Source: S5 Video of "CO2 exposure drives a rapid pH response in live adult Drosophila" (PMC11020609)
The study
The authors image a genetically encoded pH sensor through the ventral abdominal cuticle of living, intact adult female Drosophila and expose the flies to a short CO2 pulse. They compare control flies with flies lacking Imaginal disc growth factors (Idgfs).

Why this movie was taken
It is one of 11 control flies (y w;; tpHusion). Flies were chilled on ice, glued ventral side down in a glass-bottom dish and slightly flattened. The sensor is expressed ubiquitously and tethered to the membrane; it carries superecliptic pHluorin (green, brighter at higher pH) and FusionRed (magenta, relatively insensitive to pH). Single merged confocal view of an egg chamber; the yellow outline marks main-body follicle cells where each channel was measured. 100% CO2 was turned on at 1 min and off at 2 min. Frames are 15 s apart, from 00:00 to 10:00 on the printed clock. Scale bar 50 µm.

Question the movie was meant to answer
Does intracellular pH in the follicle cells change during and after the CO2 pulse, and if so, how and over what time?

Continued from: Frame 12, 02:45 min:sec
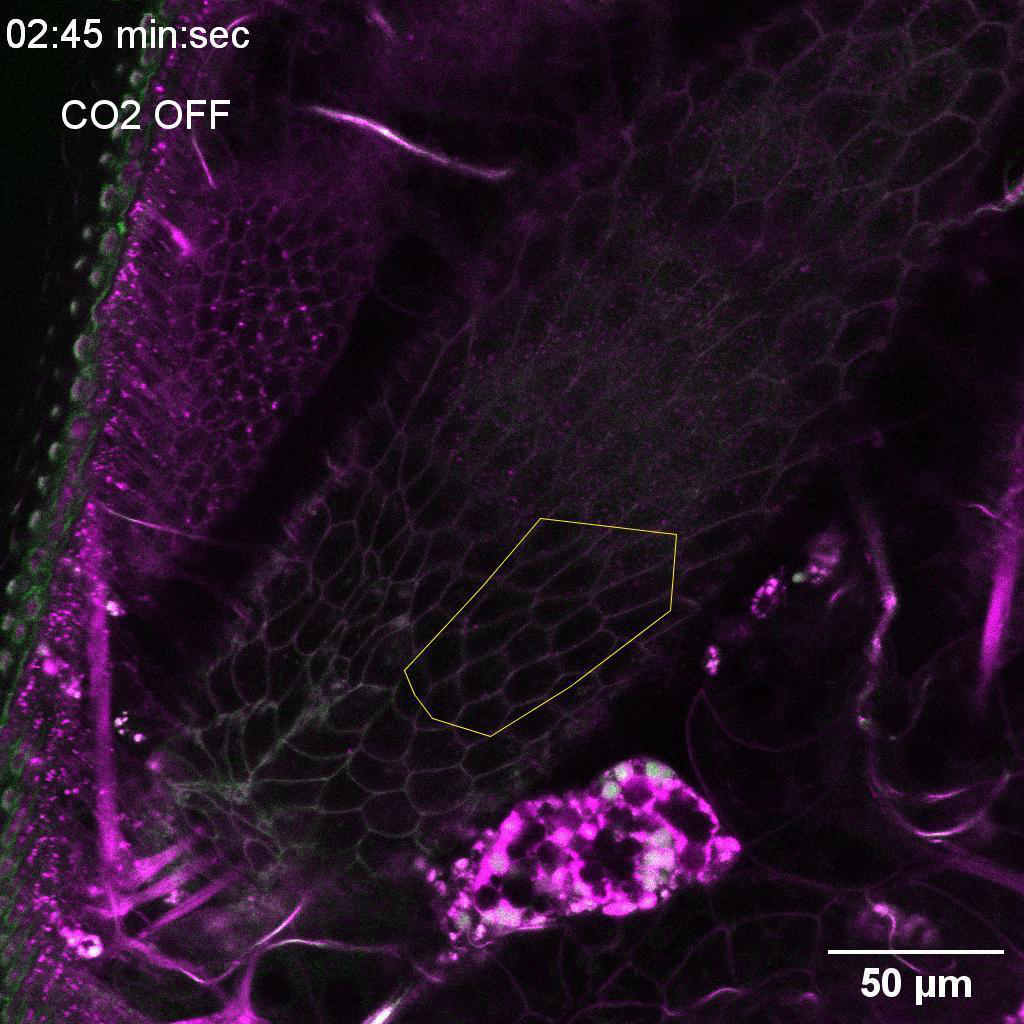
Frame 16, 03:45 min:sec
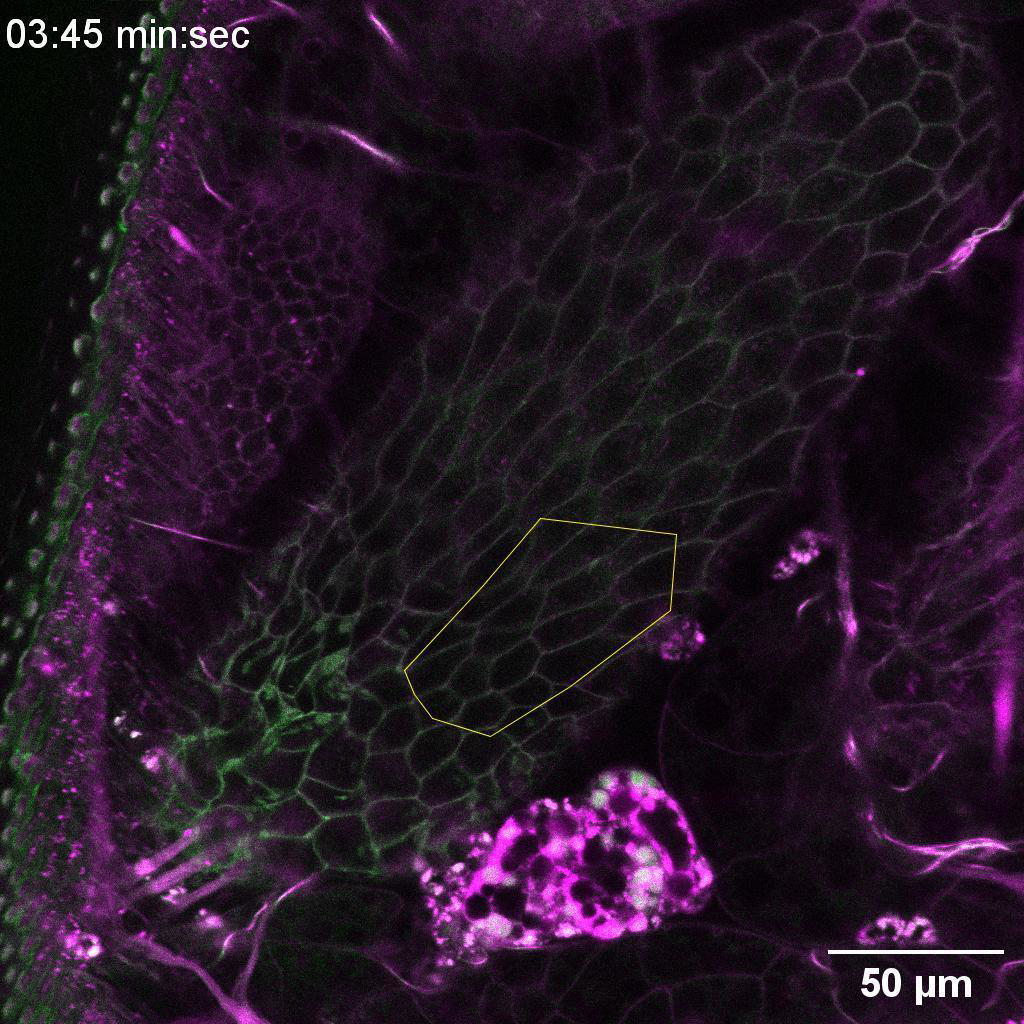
The follicle cells are now clearly recovering from the acid load, far more slowly than they acidified. Along main-body borders, pHluorin rises gradually through the minute, moving the signal from FusionRed-tinged to nearly balanced, yet it stays much dimmer than at rest 1 min 45 s after CO2 went off. CO2 washout probably consumes protons, and acid export may add to this, though the frames cannot separate the two. Central outlines sharpen as the focal plane cuts the cells differently, but the changed channel balance supports a real pH rise.

Cells toward the crowded pole still lead, with pHluorin dominant by 03:30. By 03:45 they look narrowed and creased, their membranes crumpled into a bright mesh. Extra membrane adds brightness, but not by itself the shift toward pHluorin. This crumpling, alongside shifted tracheae and fat-body cells, could mean muscle is regaining activity, though slow drift remains possible.

The smaller-celled chamber still looks FusionRed-dominant, but it started that way. Its ratio has risen clearly since 02:45 and is now well over half its own pre-CO2 value, so it is recovering at about the same pace.

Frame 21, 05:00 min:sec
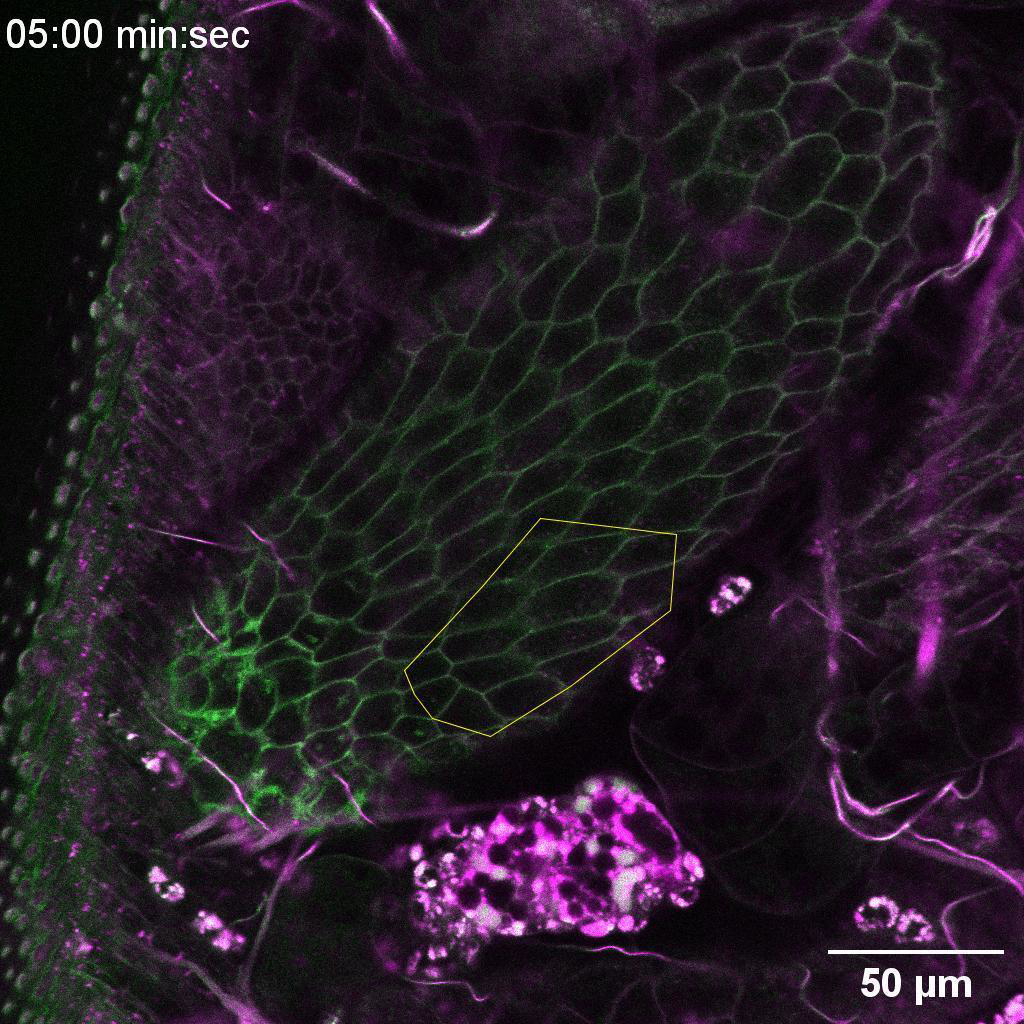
The follicle cells have moved well into recovery: pHluorin now clearly outshines FusionRed along most main-body borders, including the outlined patch, 3 min after CO2 went off. The rise is gradual, with the balanced signal tipping toward pHluorin at about 04:15 to 04:30. Acidification took seconds, but this reversal takes minutes, probably because it depends on CO2 washout and perhaps acid export. Return to resting pH is not established; the ratio is still about a fifth below its starting value.

Recovery is somewhat uneven along the epithelium. Cells at the crowded pole lead, while those at the far end remain a little paler at 05:00. Gas clearance, export capacity or imaging depth could differ along the chamber.

The chamber jumps about 16 µm toward the crowded pole between 04:15 and 04:30, the crumpled polar cells open into rounded outlines, and nearby tracheae bend and straighten from frame to frame, so muscle activity is probably returning. The smaller-celled chamber dims slightly in FusionRed while its pHluorin rises, bringing its ratio close to the pre-CO2 value. It therefore looks largely recovered by its own standard, although depth may contribute.

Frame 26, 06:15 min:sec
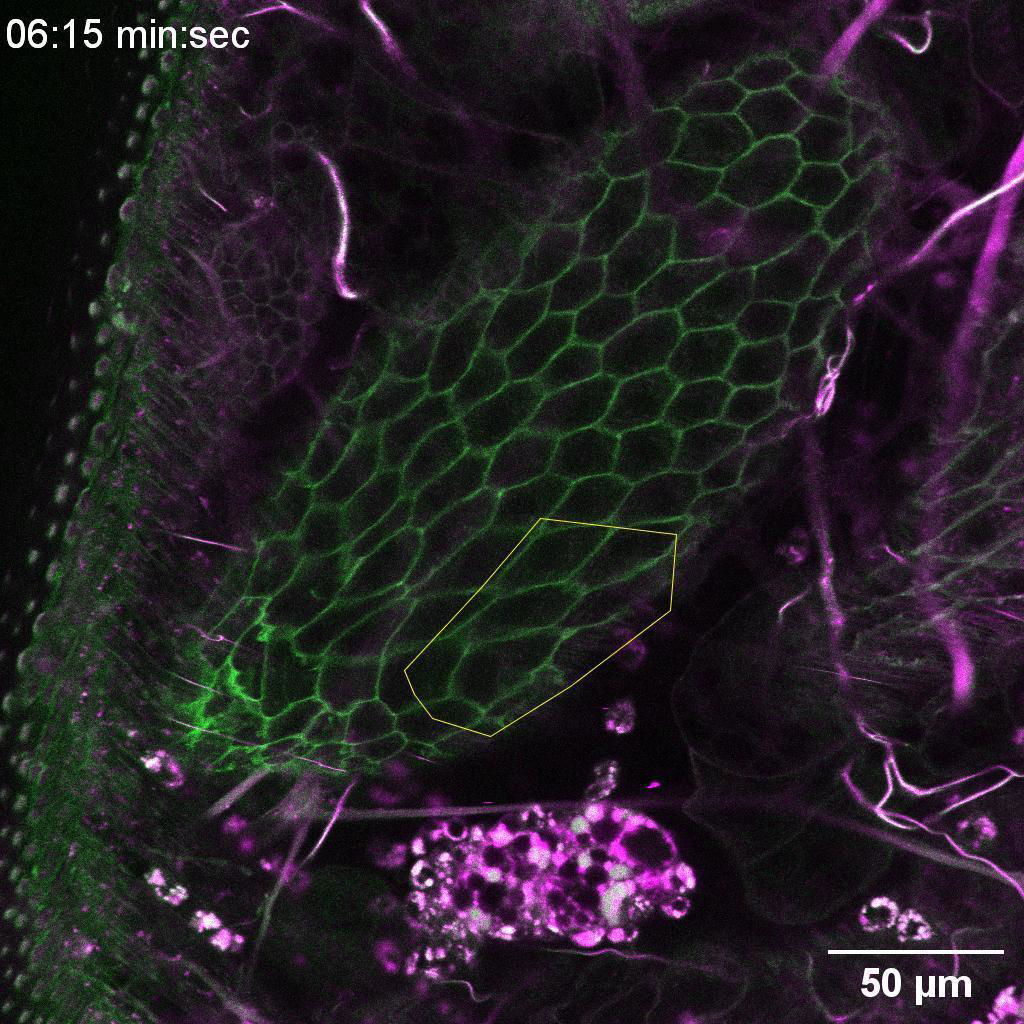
The follicle cells continue to recover, and by about 05:45 to 06:15 the pHluorin-to-FusionRed ratio in the outlined patch is back at its pre-CO2 value, roughly 4 min after the gas went off. The far end reaches its own starting balance last, within about a minute of the cells near the crowded pole, so the earlier unevenness looks like a difference in timing rather than a lasting failure to recover. Continued CO2 loss and acid export could both contribute. Both channels are still dimmer than at the start, so bleaching of FusionRed or a deeper section may flatter the ratio, and exact return to resting pH is not proven.

Muscle activity is now more convincing. The chamber jerks by 10–20 µm in several steps after 05:00, including about 15 µm toward the crowded pole by 06:00. A trachea beside it kinks from 05:30 to 06:00, then straightens by 06:15. The pHluorin gain is steady through these jolts, so movement does not explain it. The smaller-celled chamber has also passed its own starting ratio at about 05:15 to 05:30, which supports recovery there too.

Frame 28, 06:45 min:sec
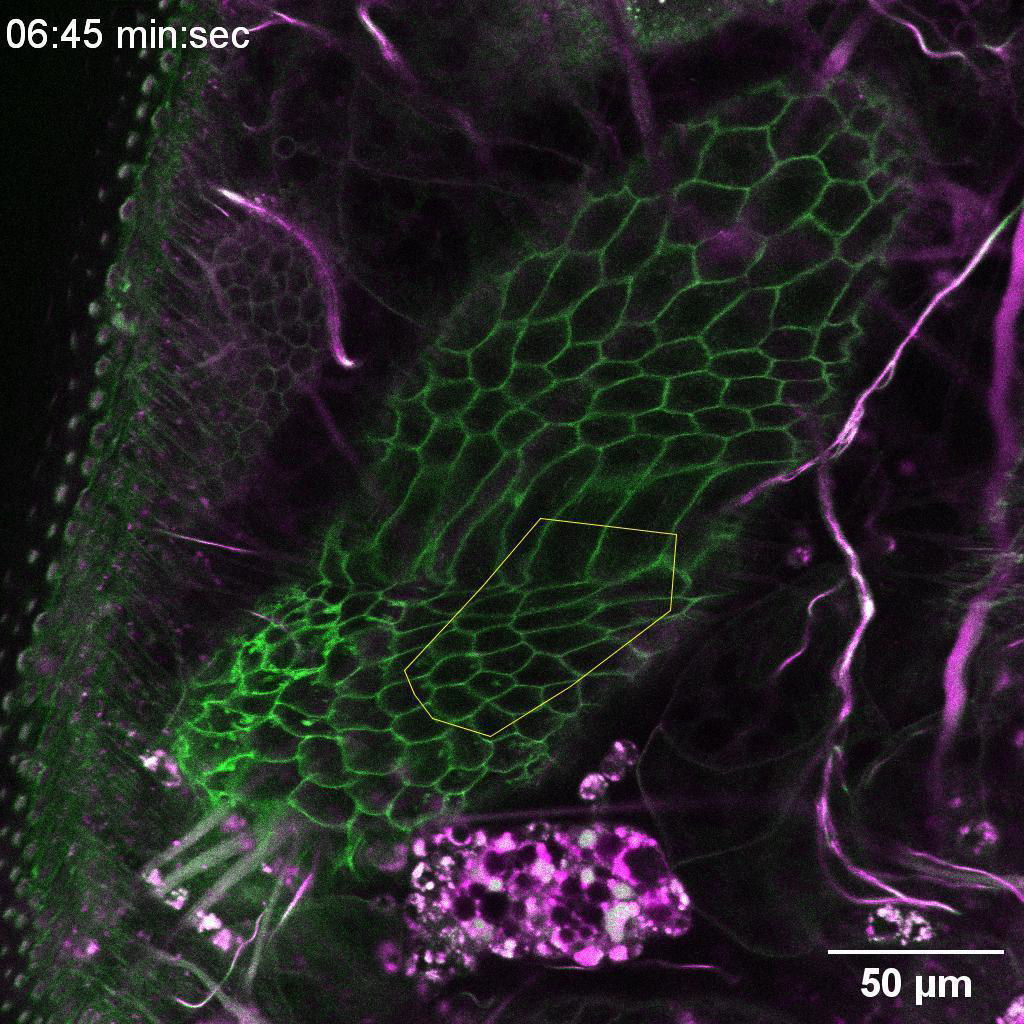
The ovarian muscle has probably regained strong contractions, and the chamber is again caught moving during the scan. At 06:30 the folded polar cells open into rounded outlines while the main body stays smooth. By 06:45 a waist seems to form, with drawn-out cells on its main-body side and narrowed, crowded cells beside it toward the pole. As before CO2, these bands lie parallel to the scan lines, so they mark rapid movement rather than a measurable pinch. Their return more than 4 min after gas-off shows that the stillness under CO2 was reversible, whatever its cause. The cells remain joined, and nearby tracheae bend and straighten as the tissue shifts.

pHluorin clearly dominates along borders on both sides of the waist, and the ratio in the outlined patch has climbed above its pre-CO2 value (about 1.7 against 1.4). pHluorin itself is still slightly dimmer than at the start, while FusionRed is about a third dimmer, so FusionRed bleaching could account for the excess; an alkaline overshoot is not established. The smaller-celled chamber comes into clearer view and, though still FusionRed-tinged, stays at or above its own pre-CO2 balance, so it too looks recovered.

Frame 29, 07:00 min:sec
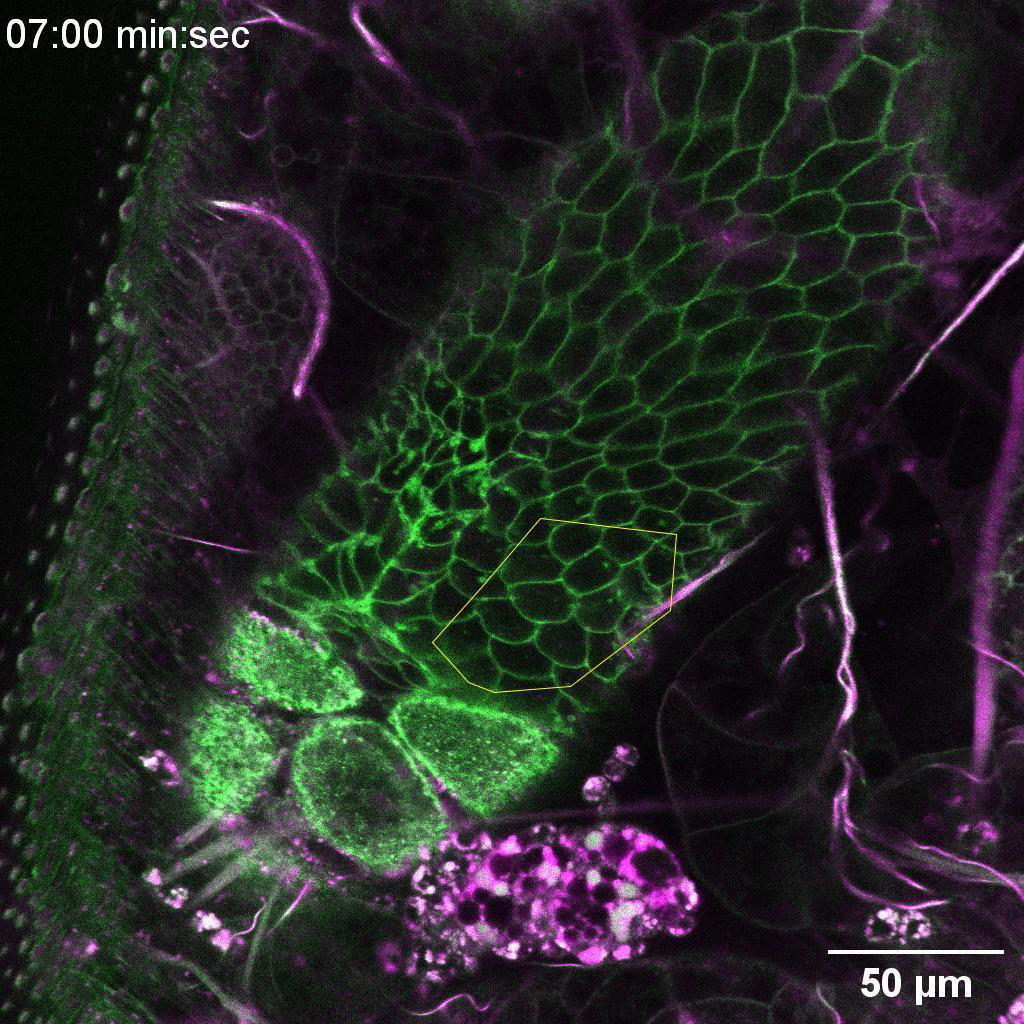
The whole egg chamber lurches about 45 µm away from its crowded pole. Main-body cells return to fairly even polygons, all still joined, which fits a chamber moving less during this scan than at 06:45. In isolated tracts the ovarioles and outer sheath each contract several times a minute, and waves can run in either direction (PMC1526757), so one frame every 15 s shows the displacement but not the wave behind it.

The shift brings four large, granular, pHluorin-rich bodies into view beyond the pole, each about 40 to 50 µm across, with narrow, spindle-shaped cells between them and the epithelium. Their size, clustering and position again fit nurse cells, the germline cells that supply the oocyte. If so, this is the anterior pole, and the bright crowded cells could be dorsal-anterior follicle cells, which form the eggshell's appendages.

pHluorin clearly dominates in these bodies and along main-body borders 5 min after gas-off. In the outlined cells it has regained roughly its pre-CO2 brightness, and the ratio is higher still (about 1.9), though the new section and FusionRed loss both inflate that. The smaller-celled chamber keeps its recovered balance.

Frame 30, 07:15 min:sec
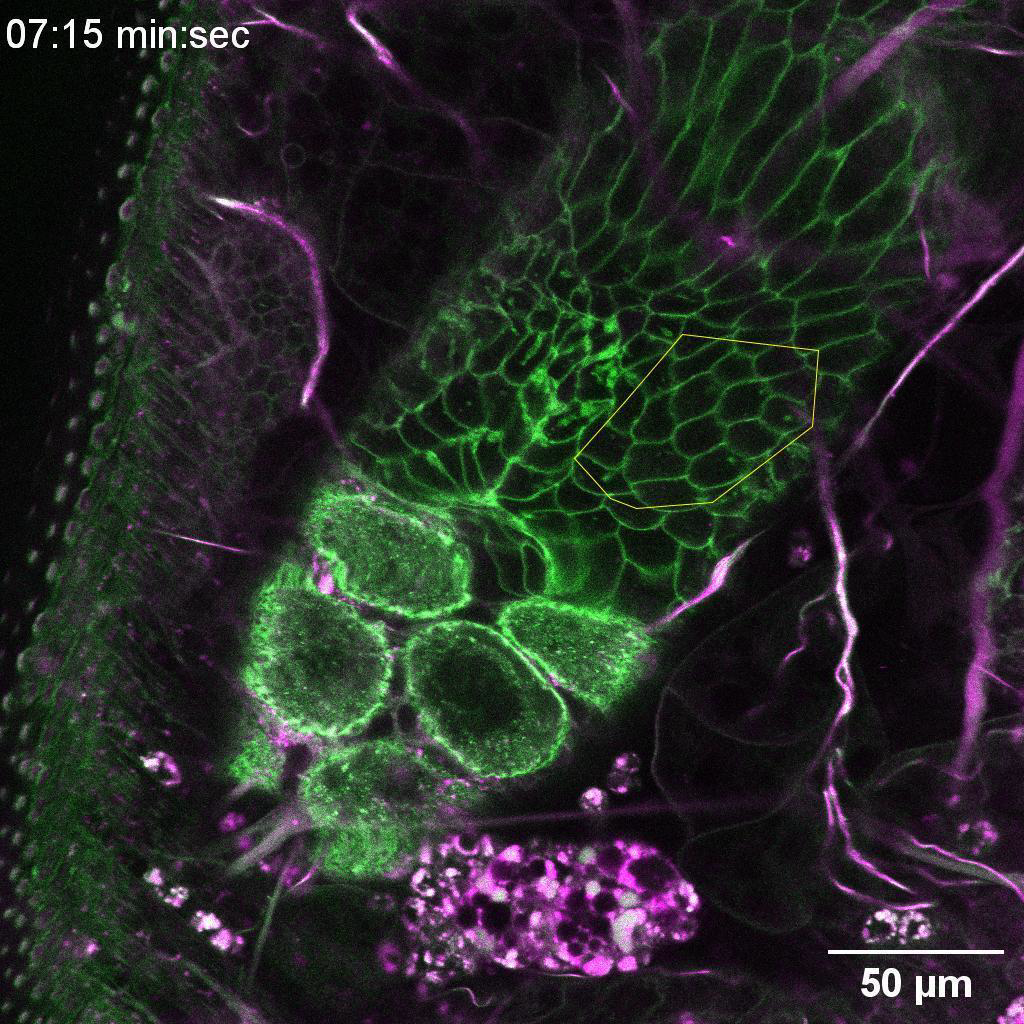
The egg chamber is carried another 45 µm or so away from its nurse-cell end, and it moves during the scan. Cells at the far end look drawn out and those in the outlined patch smaller and more crowded, but these bands follow the scan lines, so they record speed and direction of movement rather than true stretch and compression of the epithelium. Contraction of the ovarian sheaths remains the likely driver.

More of the granular bodies slide into view, at least six now, and some are cut through their middles, showing a bright rim, granular periphery and dark centre. That supports nurse cells: the rim would be membrane-tethered sensor, and the dark centre perhaps a large nucleus that excludes it. Thin cells between them may be stretched follicle cells.

pHluorin still clearly dominates along the main-body borders and nurse-cell rims, so recovery holds 5 min 15 s after gas-off. The ratio in the outlined patch is now close to a plateau, about 1.4 times its starting value. The smaller-celled chamber still carries a FusionRed tinge, as it did before CO2, but its ratio is now above where it began.

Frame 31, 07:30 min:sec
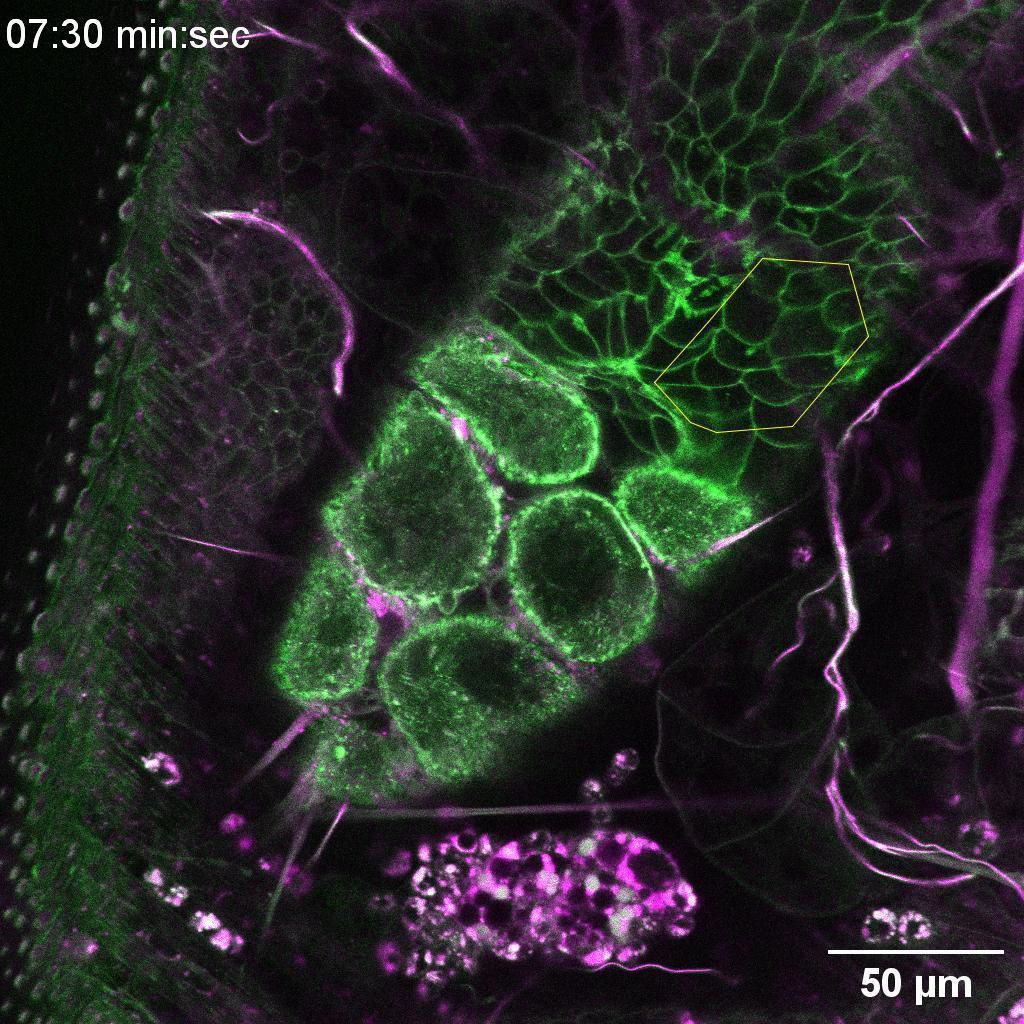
The egg chamber is carried another 50 µm or so away from its nurse-cell end, the third such step in a row. Cells toward the far end that looked drawn out 15 s ago are now shorter, and those in the outlined patch look larger and broader. Because the earlier shapes were partly motion distortion, this reversal says more about how fast the chamber was moving in each scan than about strain in the sheet.

About seven nurse cells are now in view. They are roughly 45–50 µm across, rounded and separated by gaps. Known staging places shrinking nurse cells, with stretch follicle cells starting to enter the spaces between them, at stage 11, while cytoplasm is being dumped into the oocyte (PMC8228772). In another control fly the nurse cells are larger and packed edge to edge, as expected earlier. The chamber is therefore probably at about stage 11, perhaps nearing 12, with dumping under way. FusionRed-rich spots between the nurse cells could be acidic organelles in stretch follicle cells, which that review describes at stage 12, or trachea.

pHluorin still dominates along main-body borders and nurse-cell rims, with no clear further rise 5 min 30 s after gas-off. The smaller-celled chamber, still FusionRed-tinged, sits above its own starting ratio.

